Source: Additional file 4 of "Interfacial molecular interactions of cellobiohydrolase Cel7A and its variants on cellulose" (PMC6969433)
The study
The authors image single molecules of Cel7A, a cellulose-degrading enzyme of the fungus Trichoderma reesei, to measure how long they stay on cellulose. They compare wild-type and catalytically deficient (E212Q) enzyme, each intact or as the isolated catalytic domain ("core", without linker and cellulose-binding module). There are no cells.

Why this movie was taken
It is one of three movies of wild-type core. Acid-treated algal cellulose fibrils were settled on hydrophobic glass blocked with BSA; the enzyme is in oxygen-scavenging buffer, which slows bleaching of the dye. One greyscale panel shows Cy5 fluorescence under total internal reflection, which excites only about 100 nm above the glass. Spots report Cy5-labelled enzyme; the cellulose itself is not shown in this channel. The laser lights an area about 50 µm across. Field 66 × 66 µm; recorded at 1 frame per second, playback 20 per second; no printed clock or scale bar.

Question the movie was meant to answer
Where do the labelled core enzymes appear on the surface, how are they arranged, how long does each stay, and do any move?

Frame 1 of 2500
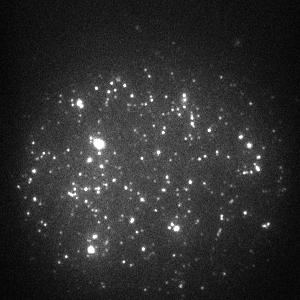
Cel7A core, the isolated catalytic domain, is meeting crystalline cellulose fibrils without the binding module that normally helps hold the enzyme to the surface. From other work, the domain encloses a long tunnel: it threads in a cellulose chain, usually from the reducing end, and cuts off cellobiose repeatedly as it advances, with E212 as the catalytic nucleophile. This wild-type core can still cut, so a molecule may leave soon after landing, or thread a chain and stay until it finishes, stalls or backs out. The movie will probe how long each stays, though bleaching can also end a spot.

Many Cy5-labelled enzymes are already held at the surface, appearing as discrete spots over a faint haze, probably from enzyme in solution plus background. Some line up in short rows or arcs, as expected if they share a fibril, but the unlabelled cellulose cannot confirm this. Scattered spots could sit on short fibrils or stick to imperfectly blocked glass. Most small spots are probably one or a few molecules; the few large, intense ones are more likely enzyme aggregates or crowded fibril bundles. The sparse margin reflects the laser's limited area. A single frame cannot yet show residence or movement.

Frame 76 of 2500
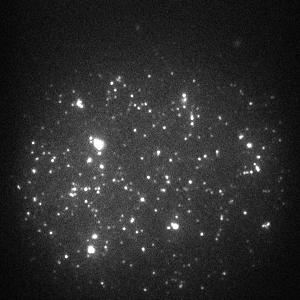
The Cel7A cores are turning over on the surface at very different rates: over these 75 s, some molecules arrive and others are lost while many sites stay occupied. Enzymes in the short row left of centre and in the row near the right edge largely keep their places, consistent with molecules whose tunnels hold a chain, working slowly or stalled. A core just right of centre brightens within about 12 s and remains, while another site slightly below it fills only near the end. Several bright spots along the upper part of the field are lost, by unbinding or bleaching.

Loss beside gain suggests exchange with enzyme in solution, although a blinking dye, or a new molecule landing on a vacated site, could mimic either.

No core clearly travels along a row. Elsewhere Cel7A advances by nanometres per second, so steps this small could be hidden within a spot. The most intense bodies persist, as aggregates would.

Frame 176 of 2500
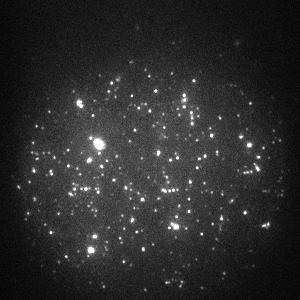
Wild-type cores keep exchanging with the surface, and one row briefly fills up. Near the centre, two sites about 3 µm apart have been lit since early on; between about 165 and 175 s two cores appear between them, so four enzymes read as one straight row. Cores moving nanometres per second could not have spread that far so quickly, so they probably landed separately on one fibril.

One isolated core near the lower margin of the lit area does move. It sat still until about 60 s, then creeps about 1.5 µm in one direction by 145 s, in small jumps, while a nearby spot stays fixed. At nearly 20 nm/s this is several times the 3 nm/s average reported for processive Cel7A (PMC8390518), so a loosely held molecule sliding, or a shifting fibril, is likelier than cutting.

Stays differ widely. A bright site left of the central row falls to about a third between 105 and 110 s and stays dim, as if some of several dyes were lost, whereas a core to the upper right appears by 120 s and is still there at 175 s. The upper-right row holds its line, and the row left of centre stays occupied.

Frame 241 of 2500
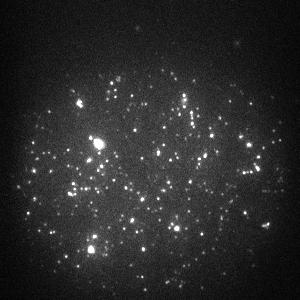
The central Cel7A row empties again within about 10 s, so its inner cores were brief visitors of roughly 5-15 s, while the core at its left end stays. The oblique row just above did not come from it: two of its cores were already lit well before the horizontal row filled, and both rows were lit together at 175 s. One new core does join the oblique row between 180 and 185 s, just as the last inner core vanishes about 1 µm away. Separate binding and release explain this, although a loose fibril end carrying that one molecule is possible; the distance is too far for processive cutting. One oblique core is then lost near 230 s and two bright ones remain at 240 s.

Stay lengths still vary widely. A close pair below the intense upper-left body is seen only near 230 s, for less than about 10 s, as brief binding or dye blinking would give. Several bright upper cores are lost, whereas the upper-right row persists and gains a faint core at its lower end by about 205-215 s.

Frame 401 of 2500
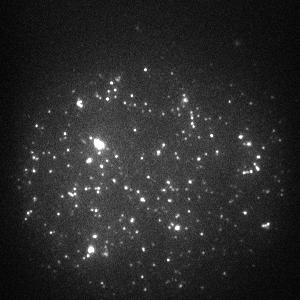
Most Cel7A cores that hold a place now keep it for minutes, while others exchange around them. Where the two central rows met, the long-lit cores stay put for these 160 s. An oblique row of about four below and left of it, the lower upper-right row and much of the curved right-hand row also remain, consistent with threaded chains and slow or stalled work. Replacement could also keep a site lit.

Exchange takes several forms. A site at the top edge flashes from about 330 s, bright near 345, 370 and 400 s and dim again within 5-10 s each time, so it reports blinking or repeated brief binding rather than one stay. A bright core right of centre, lit since the start, disappears within about 5 s near 350 s, in a single step as expected for release or bleaching of one molecule. A loose arc of cores fills in above centre. The spot touching the most intense body dims by about a third between about 240 and 260 s and then persists, suggesting that site held several dyes and lost only some.

No core visibly travels along a row.

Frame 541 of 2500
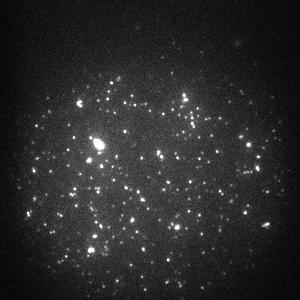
The wild-type cores exchange site by site, and one fibril is briefly crowded. Along the arc above centre, about eight cores line up near 470 s, then thin to a changing few, as expected if separate molecules keep landing on one fibril. The row left of centre keeps its main sites, with one going dark only in the last few seconds and a faint member dimming; the oblique row below and right of it keeps about four.

Beside the bright core near the centre, a new core appears below by about 410 s while its upper neighbour stays lit until about 465 s, so arrival and loss explain this better than a slide. A different change does suggest motion. An isolated core above centre, lit since the start, last holds its place near 490 s; spots then show 2-3 µm from there at about 495-510 s, at the old place again near 535 s and 2 µm away at 540 s, over a patch of diffuse, streaky haze. A core carried by a loose fibril that swings in and out of the excited layer would do this, though separate brief landings cannot be excluded.

The top-edge site goes on flashing until about 420 s and is then dim. The field is still well populated, so enzyme in solution probably replaces the losses.

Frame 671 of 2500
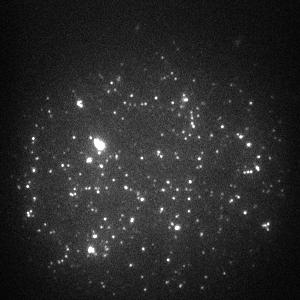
Wild-type cores come and go singly while the occupied fibrils keep their pattern. In the row left of centre, the site that went dark near 540 s is lit again by about 550 s, and the row's main sites then hold their spacing to 670 s. A gap that short fits a blinking dye or a quick replacement; the row as a whole neither emptied nor refilled.

In the oblique row beside it, cores at both ends stay for these 130 s. A faint site next to the upper end core brightens abruptly at about 583 s and fades back over the next minute without shifting, as a second molecule landing there and leaving would give.

Shorter stays continue: a core between the most intense body and the left row arrives by 560 s and is gone by 605 s, a stay of 40-50 s. The wandering signal above centre sits about 1.5 µm from its first place from about 555 to 585 s, then is lost. That offset is far for processive cutting, so fibril motion or replacement is likelier.

The short right-hand row persists with three clear cores, consistent with slow or stalled enzyme.

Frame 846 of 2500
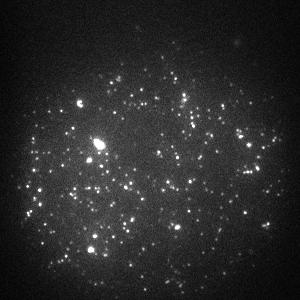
Cel7A cores keep binding and leaving one at a time, and the left row keeps its sites. Near 745 s one close pair of its members dims for about 5-10 s and recovers, while the rest stay lit, so dye blinking or quick replacement fits better than the fibril emptying. That pair then brightens near 800 s, as if another core had joined it.

Some newcomers stay for minutes. A core lands about 1.3 µm from the upper end of the oblique row by about 680 s and is still lit at 845 s, so it probably threaded a chain. Another core, near the row's lower right, is seen only at about 815-825 s, as brief binding would give.

Left of the most intense body, one core is largely lost by about 735 s while another appears about 2 µm away by 750 s. A third site lights by 787 s, so separate arrivals explain this better than travel. The short right-hand row still holds three cores, and no core visibly advances.

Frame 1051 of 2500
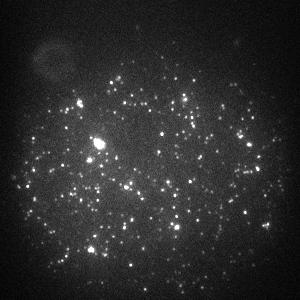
The cellulose surface keeps taking up new wild-type Cel7A cores after about 17 minutes, now along a second line. Above the bright body below centre, a new core appears by about 950 s; beneath it, a site that had been flickering becomes steadily lit by about 980 s; and a third core lands beyond the first by 1040 s, so by 1050 s three cores form a line of about 7 µm leading down to that body. The first two stay lit as the third is added, so separate landings on one unseen fibril explain the line better than travel.

The left row keeps its main sites, with one member going dark for a few seconds at a time after about 1030 s. In the oblique row both end cores persist. The upper end's neighbour dims by nearly half at about 950-955 s and recovers without going dark, so it may be one or a few molecules held throughout, although replacement cannot be excluded. The right-hand row dims but remains.

A compact bright particle has appeared at upper left by 1030 s and blurs into a faint disc by 1050 s, so it is probably a drifting clump moving out of focus, not bound enzyme.

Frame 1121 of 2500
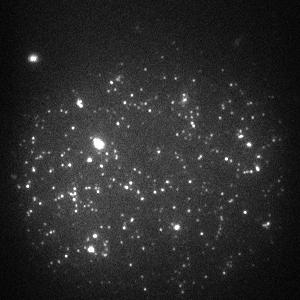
The second line of wild-type cores now loses members one by one, after stays from under a minute to about two or three minutes. The outermost core, there since about 1040 s, dims, shifts roughly 0.6 µm sideways and is gone by 1080 s. The core nearest the bright body, steadily lit for about two minutes, is lost within 5 s near 1105 s, while the middle core is still lit at 1120 s, some 170 s after it appeared. Another core beside the line stays only from about 1080 to 1110 s. The remaining sites do not shift along the line, so release or bleaching empties it, not travel.

Near the most intense body, one core is present at 1062 and 1073 s beside a neighbour that stays, and is absent at 1050 and 1085 s. Its stay was therefore under about 35 s, as a short cutting run or failed threading would give. A bright isolated core above centre is lost within 12 s.

The left row stays loaded, with a tight cluster of cores at its left end by 1120 s, so binding sites there are still available.

The drifting particle at upper left returns to focus as a compact bright body by 1062 s, several micrometres from where it was, and then stays: probably a labelled aggregate or fibril clump that settled.

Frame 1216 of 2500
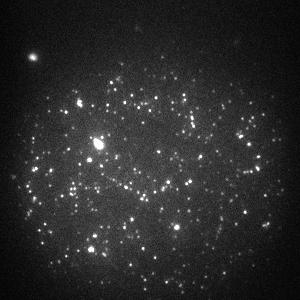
The oblique row reads as one fibril-like line about 10 µm long, and most of its wild-type cores are held rather than new. The sites beyond its upper end core, toward the intense body, were already lit when this interval began; one of them about doubles in brightness by 1175 s, as a further landing would give, and only faint traces appear beyond them by 1215 s. The established members keep their places, so nothing here suggests cores spreading by travel.

At the lower end, one core about 1.7 µm further along is seen only at 1152 s, so it stayed under about 32 s. A different neighbour, closer in, arrives by about 1185 s and is still there at 1215 s, with a third by then. Such clustering may mark a patch rich in accessible chain ends.

Other newcomers hold longer: one lands beside a long-lived core right of centre by about 1165 s, and two beside the intense body by 1183 s; all remain at 1215 s, consistent with threading. The left row keeps its tight cluster.

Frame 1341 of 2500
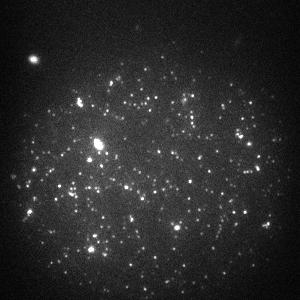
Brief visitors leave the oblique fibril while its main sites stay lit: both end cores hold for these 125 s, as do the sites along its upper part. At the lower end, the neighbour that arrived near 1185 s is gone by 1220 s, after about 30 s, while another close by remains. A short slanting row just beyond the lower end dims in part within about 20 s, but all three of its long-lit sites are still present, so some of several dyes were probably lost or a brief neighbour left.

Three newcomers that could have been threaded leave within a minute or so: the one right of centre is gone by about 1240 s, after 75-80 s, and the pair above the intense body by about 1245 and 1265 s, after 65-80 s. Another core lights just below that body by 1236 s, at a site that had been occupied for many minutes earlier in the movie, and remains at 1340 s. It may have threaded, although a spot that repeatedly captures enzyme would look the same.

The left row stays loaded. The settled upper-left body shifts about 0.5 µm while neighbouring sites stay fixed, so it is probably a loosely attached clump rather than a travelling enzyme.

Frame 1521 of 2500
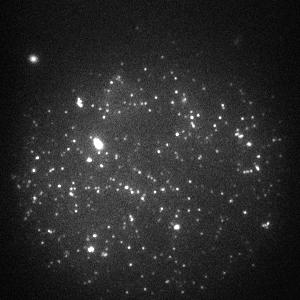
Wild-type cores land at single sites along fibrils near the centre that are already occupied. In the upper part of the oblique row, a core lights between two held sites at about 1370 s and is gone by 1410 s, a stay of roughly 40 s. At about 1410 s another lands some 1.7 µm below the upper end core and is still there at 1520 s, dimming only briefly. The held sites on either side stay lit, so new landings fit better than one molecule advancing. Just above, four sites that were already lit are joined by a fifth near 1455 s, making a roughly parallel line over 5 µm and suggesting a second fibril.

The spot long attached to the intense body's upper edge brightens by 1360 s and keeps fluctuating, while a core beside it shows only from about 1480 to 1495 s. The core below the body persists, consistent with threading, though replacement remains possible.

A bright left-edge spot seen at about 1345 s falls back to a faint level by 1360 s, so it stayed under 30 s. The left cluster loses one bright member by about 1390 s, after it had been lit for over four minutes.

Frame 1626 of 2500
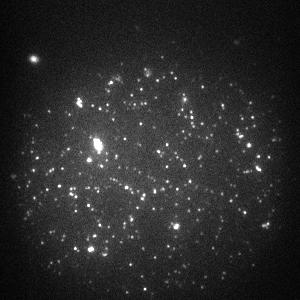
A new wild-type core extends a short slanting fibril-like line right of centre. Two or three faint cores mark the line at 1520 s; at about 1565 s a bright core lands at its lower end, so the line then runs about 3.5 µm. That newcomer is still lit at 1625 s and may have threaded a chain, although replacement remains possible.

The oblique row keeps its anchor sites, and a core lights in a gap of its upper part by about 1590 s, so the line looks evenly loaded. The parallel line just above keeps all five sites. Its brightest core falls to about half near 1530 s and then to a third or less without going dark, as loss of some of several dyes would give, so the fibril is not emptied.

Between these lines and the intense body, one spot shows only at about 1555 s and another, roughly 1 µm away, only at 1560 s. They could be two short bindings or one loosely held molecule. A separate site about 3 µm off has been lit since about 1550 s, looks elongated at times and persists.

At the upper edge, a diffuse disc at 1555 s gives way to a compact body by 1572 s that stays, probably another particle or clump settling.

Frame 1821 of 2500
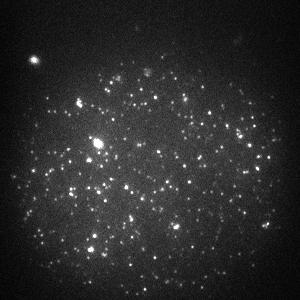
Wild-type cores keep turning over on the same probable fibrils for these 195 s, with long-held sites among short stays. In the oblique row the bright mid-row and lower-end cores persist, while faint neighbours on the upper part, some lit for many minutes, are lost by about 1725 s. A held upper site then roughly doubles in brightness near 1790 s and stays bright, as a second molecule joining it would give. The parallel line above keeps its sites, with individual members flickering.

The bright core ending the slanting line right of centre is still lit at 1820 s, strengthening the case for threading, although replacement remains possible. A core aligned with the line's upper end is lost near 1755 s after about five minutes, and one curved streak at 1788 s may be bound enzyme on a loose fibril.

At the intense body's upper edge, a faint site brightens by 1722 s and stays, probably through another arrival. To its right, the site lit since about 1550 s is almost invisible at 1788 s, then shows a close pair: rebinding or dye blinking, so a lit site need not mean one continuous stay.

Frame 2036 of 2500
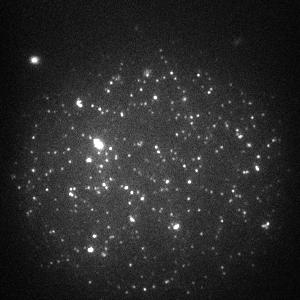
Wild-type cores load the slanting line right of centre more fully, then part of it is lost. A core about 1 µm beyond its upper end lights by about 1825 s and is lit at 2035 s, but with two dark gaps of 20-40 s, so repeated landing or blinking is likelier than one stay. Between about 1915 and 1960 s other cores light between this line and the bright core near the centre, tracing a gently curved file of roughly 7 µm. The brightest inner site, lit for most of the movie so far, fades and is dark by about 2005 s, while other inner sites remain lit at 2035 s. The end sites do not shift, so landing and release along one or more fibrils fit better than spreading by travel. The bright end core's site has now been lit for nearly eight minutes, consistent with a slow or stalled threaded enzyme, or with replacement.

The oblique row keeps its main sites, and a core arrives beside its lower end by about 1925 s and stays. The parallel line above mostly holds, losing one long-lit member near 1970 s.

Right of the slanting line, one core is seen only from about 1990 to 2000 s, and another lights roughly 2 µm away by 2025 s. The dark interval and the distance favour replacement over processive cutting.

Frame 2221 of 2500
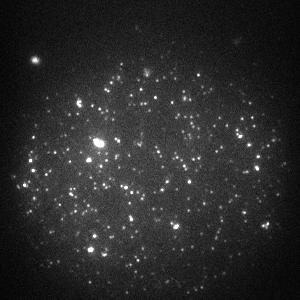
Wild-type cores flicker over the same places below the left row while much of the oblique row is held. Under the row's tight cluster, a short file of cores about 3 µm long shows at about 2128-2189 s, but most of its sites were already lit before; individual ones brighten and fade over tens of seconds without shifting. Rebinding at fixed spots or dye blinking explains this better than a wave of loading or travel. The cluster itself persists, so enzymes there may be threaded or continually replaced. In the left row, a core site that had been lit for over ten minutes goes dark near 2155 s.

Along the left edge, one core is bright by about 2165 s and stays, while another shows nearby only at about 2220 s, for less than 10 s. A core left of the intense body shows only from about 2050 to 2070 s.

A core at the intense body's upper edge is lit from about 2150 to 2205 s, a stay near one minute. At about 2220 s a close pair appears to the right of the body: one member is a faint long-lit site that brightens, and the other is new.

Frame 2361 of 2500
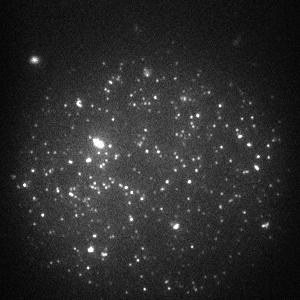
Wild-type cores close a gap between the left row's tight cluster and the short file below it. Near 2235 s a core lights about 2 µm from the cluster, beside file sites that were already lit, so by 2267-2290 s the cores read as one slanting line of roughly 6.5 µm. The sites then flicker and some dim by 2337-2360 s, but most, including the cluster's bright core, are still lit. A few new landings on one partly occupied fibril explain the line; nothing needs to travel along it.

The left row then links up: near 2337 s evenly spaced cores span nearly the whole gap to the oblique row's anchor sites, and by 2360 s the arrangement is less regular. The two may share one long fibril or two overlapping ones.

The close pair right of the intense body loses its new member by 2225 s, so that core stayed under about 10 s, as brief binding would give. Another core lights at that body's lower right edge by about 2345 s and is still there at 2360 s, and the core that flashed on the left edge is gone by 2225 s while its neighbour stays. Even after 39 minutes, binding sites and labelled enzyme remain available.

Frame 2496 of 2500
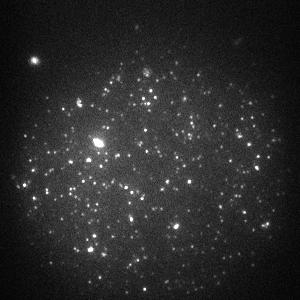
The wild-type cores are still exchanging at about 41.6 minutes, on probable fibrils whose main sites mostly stay lit. The slanting file below the left cluster remains, with members flickering, and one elongated signal at 2428 s joins the cluster to it. At 2495 s the file's main sites and the cluster's brightest core are still lit, the latter somewhat dimmer. The clearer loss is in the left row, where a site lit for nearly the whole movie goes dark by about 2390 s, by release or bleaching.

The core at the intense body's right edge is gone by 2390 s, after a stay of 40-50 s. Others land in a short row to its lower right by about 2450 s, and a compact group present above centre by about 2450 s is still there at 2495 s. One core above centre dims at about 2400-2405 s and recovers by 2410 s, as blinking or replacement would give.

The oblique row keeps its anchor sites. Apart from the core that crept near the lower margin in the first minutes, no core clearly travels; long stays fit slow or stalled threading but cannot prove cutting.

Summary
Wild-type Cel7A core, without its binding module, lands on probable fibrils, stays for a variable time and is lost by release or bleaching; other enzymes, probably from solution, replace it. The number of bright spots stays near 300-350 throughout, so arrivals balance losses. At 0 s many cores already sit singly or in rows. Most rows then keep their sites: the left row's main sites are lit until late, and the oblique row's anchors to the end. Newcomers add and leave one at a time. Two cores fill a central row only at about 165-185 s. A line above the lower bright body builds from 950 to 1040 s and empties one core at a time from 1080 s. A parallel line gains its members between about 780 and 1455 s. A bright core lands on the slanting right-of-centre line at 1565 s and that site stays lit to the end. Late in the movie the left row loses long-lit sites. The field is still populated at 2495 s.

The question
The movie answers this partly. Cores appear across the lit area as scattered spots and in rows or arcs, clear in frames 1, 541 and 1121; fibrils are inferred because cellulose is unlabelled. Sampled every 5 s, stays range from under 10 s (close pair, frame 231) to minutes: of newcomers seen in at least two samples, about half last over 20 s and roughly one in ten over 5 minutes. About one in seven of the first spots marks the same site to the end, too steadily to be read as single stays. Bleaching, blinking and replacement prevent true residence times. One core does move: near the lower margin it creeps about 1.5 µm in one direction between 65 and 145 s while a neighbour stays fixed. No core clearly travels along a row. From other work, processive runs average 39 nm at 3 nm/s and most molecules never move measurably (PMC8390518), which would be hidden within a spot here.

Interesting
First, sites such as the oblique anchors stay lit for all 41 minutes while neighbours turn over. They could be stalled enzymes, multi-dye clumps, glass sticking or defects that rebind enzyme. In the study's movie of catalytically deficient E212Q core, the same measure gives a similar fraction of sites lit to the end and similar newcomer stays, so long stays do not require cutting. I am sure of the persistence, not the cause. Varying laser exposure, counting bleaching steps and using two-colour enzyme would separate these.

Second, dark gaps of 5-40 s at fixed places, with the spot then returning, are common. They may be dye blinking or rebinding at a favoured site; some sites relight after minutes, which favours rebinding. My confidence is moderate. A second dye on each enzyme would tell the two apart.

Third, some bound enzymes change place faster than cutting allows: the creeping core, and a signal above centre that appears at several places up to 3 µm apart after 490 s. Loose fibrils may carry enzyme, since another movie of the study shows a fibril tip shifting for a second or two; sliding or separate landings are alternatives. My confidence is low to moderate. Imaging labelled or scattering cellulose simultaneously would test it.

